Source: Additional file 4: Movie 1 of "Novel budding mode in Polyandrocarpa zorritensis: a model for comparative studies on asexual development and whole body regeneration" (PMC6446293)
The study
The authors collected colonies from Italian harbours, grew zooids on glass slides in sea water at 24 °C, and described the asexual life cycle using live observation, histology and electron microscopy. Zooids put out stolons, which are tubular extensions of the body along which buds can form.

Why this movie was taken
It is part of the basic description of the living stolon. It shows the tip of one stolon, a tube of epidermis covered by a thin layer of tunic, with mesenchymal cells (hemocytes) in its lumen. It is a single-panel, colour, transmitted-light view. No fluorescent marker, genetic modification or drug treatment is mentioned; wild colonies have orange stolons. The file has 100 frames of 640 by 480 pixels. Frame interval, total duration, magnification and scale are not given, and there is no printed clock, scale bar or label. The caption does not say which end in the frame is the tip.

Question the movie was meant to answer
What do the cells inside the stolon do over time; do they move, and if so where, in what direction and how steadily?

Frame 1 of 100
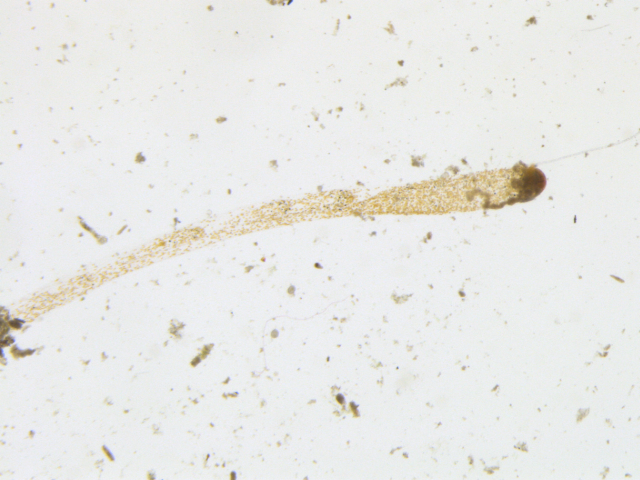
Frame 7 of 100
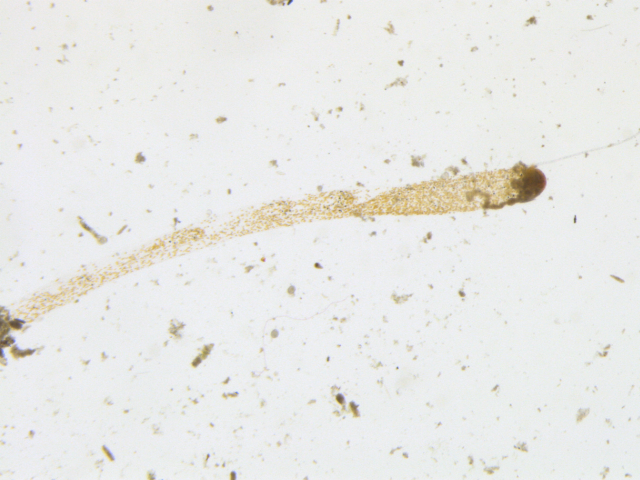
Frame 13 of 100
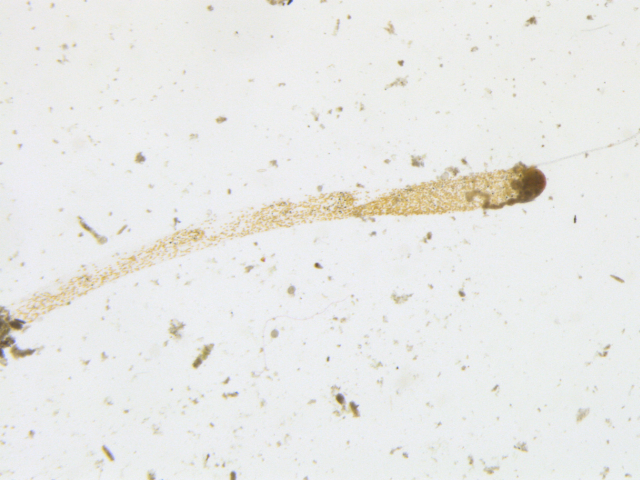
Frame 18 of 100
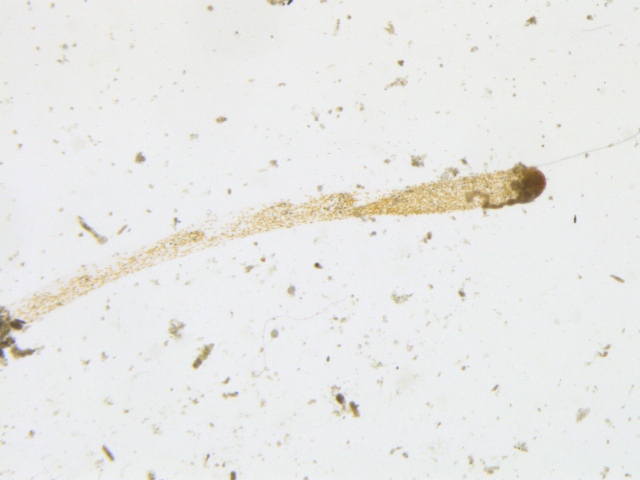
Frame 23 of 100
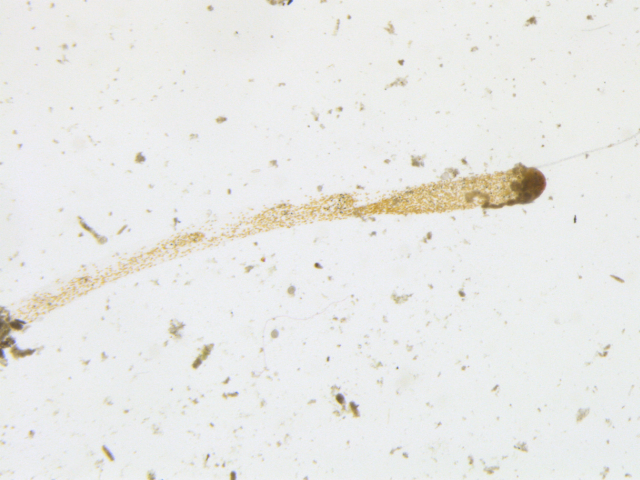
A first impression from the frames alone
Emptying starts at the tip side but filling starts at the zooid side. Seen: narrowing appears first in the wide region and later in the middle and zooid-side clusters (1-27, again 73-91). Reopening appears first near the zooid and reaches the cap last (41-50). Inference: in a uniform passive tube driven only from the zooid, both the fall and the rise in pressure should show first at the zooid end. Tip-first narrowing therefore mildly favours contraction of the distal wall, with filling supplied from the zooid. A more compliant wide region could give the same order without contraction.

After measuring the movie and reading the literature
Sea-squirt stolon refills base-first but empties patchily
In one filmed sea squirt stolon, refilling widened the tube from the body towards the tip, while in both emptyings the wide end narrowed a few frames before the middle; but blood turned back near the body before it turned at the tip, so early narrowing is not good evidence that the tip squeezes.

The tests that would settle the cause were not possible: the stolon was not cut or ligated, the heart is out of view, the wall is unstained, and there is one stolon and no time scale. What follows is order of events in that stolon; mechanism is inferred.

The stolon is a blind epidermal tube that fills with blood and empties. The first reader saw emptying begin at the tip side and refilling at the zooid side, and mildly favoured a squeeze by the distal wall.

Refilling from the zooid is real (1 of 1). Widening starts near frame 39 at the zooid end, 41-42 in the zooid-side clusters, 43-45 in the wide region and 48-50 at the cap. Drift is at most 0.2 px.

The emptying order is half right. Scaled to local amplitude, the wide body narrows before the middle in 2 of 2 emptyings, by 2.6-4.2 frames. The zooid-side clusters do not lag at half-emptying in either (+0.3 and +0.4 frames, intervals spanning zero). Inside the wide region the throat on its zooid side leads the distal body, 2 of 2. This is patchy, not a sweep from the tip. Against me, the small cap-side segment departs first in the second emptying (frame 70.5), and a principal-component measure shows the middle lag poorly.

Moving blood cells give a separate test, available for one reversal. A direction score turns zooidward between frames 63 and 66 in 5 of 5 usable bins from the zooid end to s 380, but only between 72 and 75 in the single bin near the tip (kymographs). The wide body starts narrowing at 73.5-76.5. A squeeze starting at the tip should turn flow there first. The late distal turn rests on one bin. Flow in the first emptying is mixed distally, with one body creeping tipward, and its start is not filmed. Fluid does not balance in projected width, so depth or parallel ampullae matter.

I favour zooid-driven circulation through a tube of uneven compliance (about 60%). Distal contraction (about 20%) remains open: the cap narrows and is pulled about 1.5 px zooidward at frames 41-47, though passive shortening could do this.

The source paper reports the periodic switching of flow in this movie; in passages and figures viewed I found no width change. The nearest work, PMC9720745, shows rhythmic vascular contraction in Botryllus. What remains new is modest: the order of refilling, emptying and flow turning in one P. zorritensis stolon.

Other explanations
1) Active contraction of the distal wall, about 20%. For: wide before middle, 2 of 2; cap-side segment is the earliest to depart (70.5), narrows 31.3 to 29.5 px and the cap shifts about 1.5 px zooidward at frames 41-47 while the zooid side already refills, 1 of 1; Botryllus vessels contract. Against: flow turns zooid-half first; throat leads distal body, 2 of 2; the middle does not swell while the wide region first empties. The cap pull may be passive shortening (inference).
2) Contraction starting at the throat or middle and spreading both ways, about 15%. For: earliest body onset at s 350-440; flow leaves the middle both ways at 66-72. Against: s 140 is as early; no pinch seen before the flow turns.
3) Sway, rotation or overlapping lobes distorting width, about 5%. For: cap sways about 3 px; lobes overlap. Against: order holds in four width definitions.
4) Uniform passive tube driven from the zooid: disfavoured by the scaled lag, 2 of 2, and the tube is visibly not uniform.

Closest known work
Nearest: PMC9720745 (opened in passages): Botryllus schlosseri ampullae and vascular network contract rhythmically at about 0.011 Hz (n=35 colonies), synchronously, apparently from the vascular epithelium. Same: cyclic volume change of a blind-ended epidermal vessel. Differs: other genus, wall-driven and synchronous, no order along one vessel in passages read. PMC6446293 (source, opened): flow switching in this stolon. PMC5160921 (opened): Corella heart and blood flow reverse every few minutes; no stolon. PMC9308810 (opened): P. zorritensis dormancy, no pulsation in passages read. PMC8060491 (opened): Botryllus vessel diameter and flow with age, no filling wave in passages read. PMC4659590 (opened): myosin-dependent stolon tip pulsation in a hydroid, only an analogy. Left as new: in one P. zorritensis stolon, a base-to-tip refill wave and a wide-before-middle emptying order, with flow turning later at the tip.

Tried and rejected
Total orange signal as a volume measure: nearly constant because most granules are fixed or slow. 5-95% width on the zooid side: dominated by sparse outlying cells; replaced by 10-90%, 20-80% and two SD widths. First principal component per segment: mixes sway with narrowing; its 10% onsets (6-12 frames in most segments) do not show the middle lag clearly, which counts against a strong ordering. Frame-to-frame correlation and nearest-neighbour linking of cells: locked to fixed granules or sparse. Seeded path tracking: many paths jumped to fixed granules after frame 70, so I do not count turning cells; the paths that stayed on the kymograph traces topped out at 66-69 near the zooid and about 73 near the tip. Slanted-line scores during fast wall movement (frames 42-50, and after 75 in the middle) are near zero because the wall dominates. Swelling of the middle as the wide region first empties: change at 72-79 near zero or slightly negative in most measures. Threshold width: cut off in the printout.

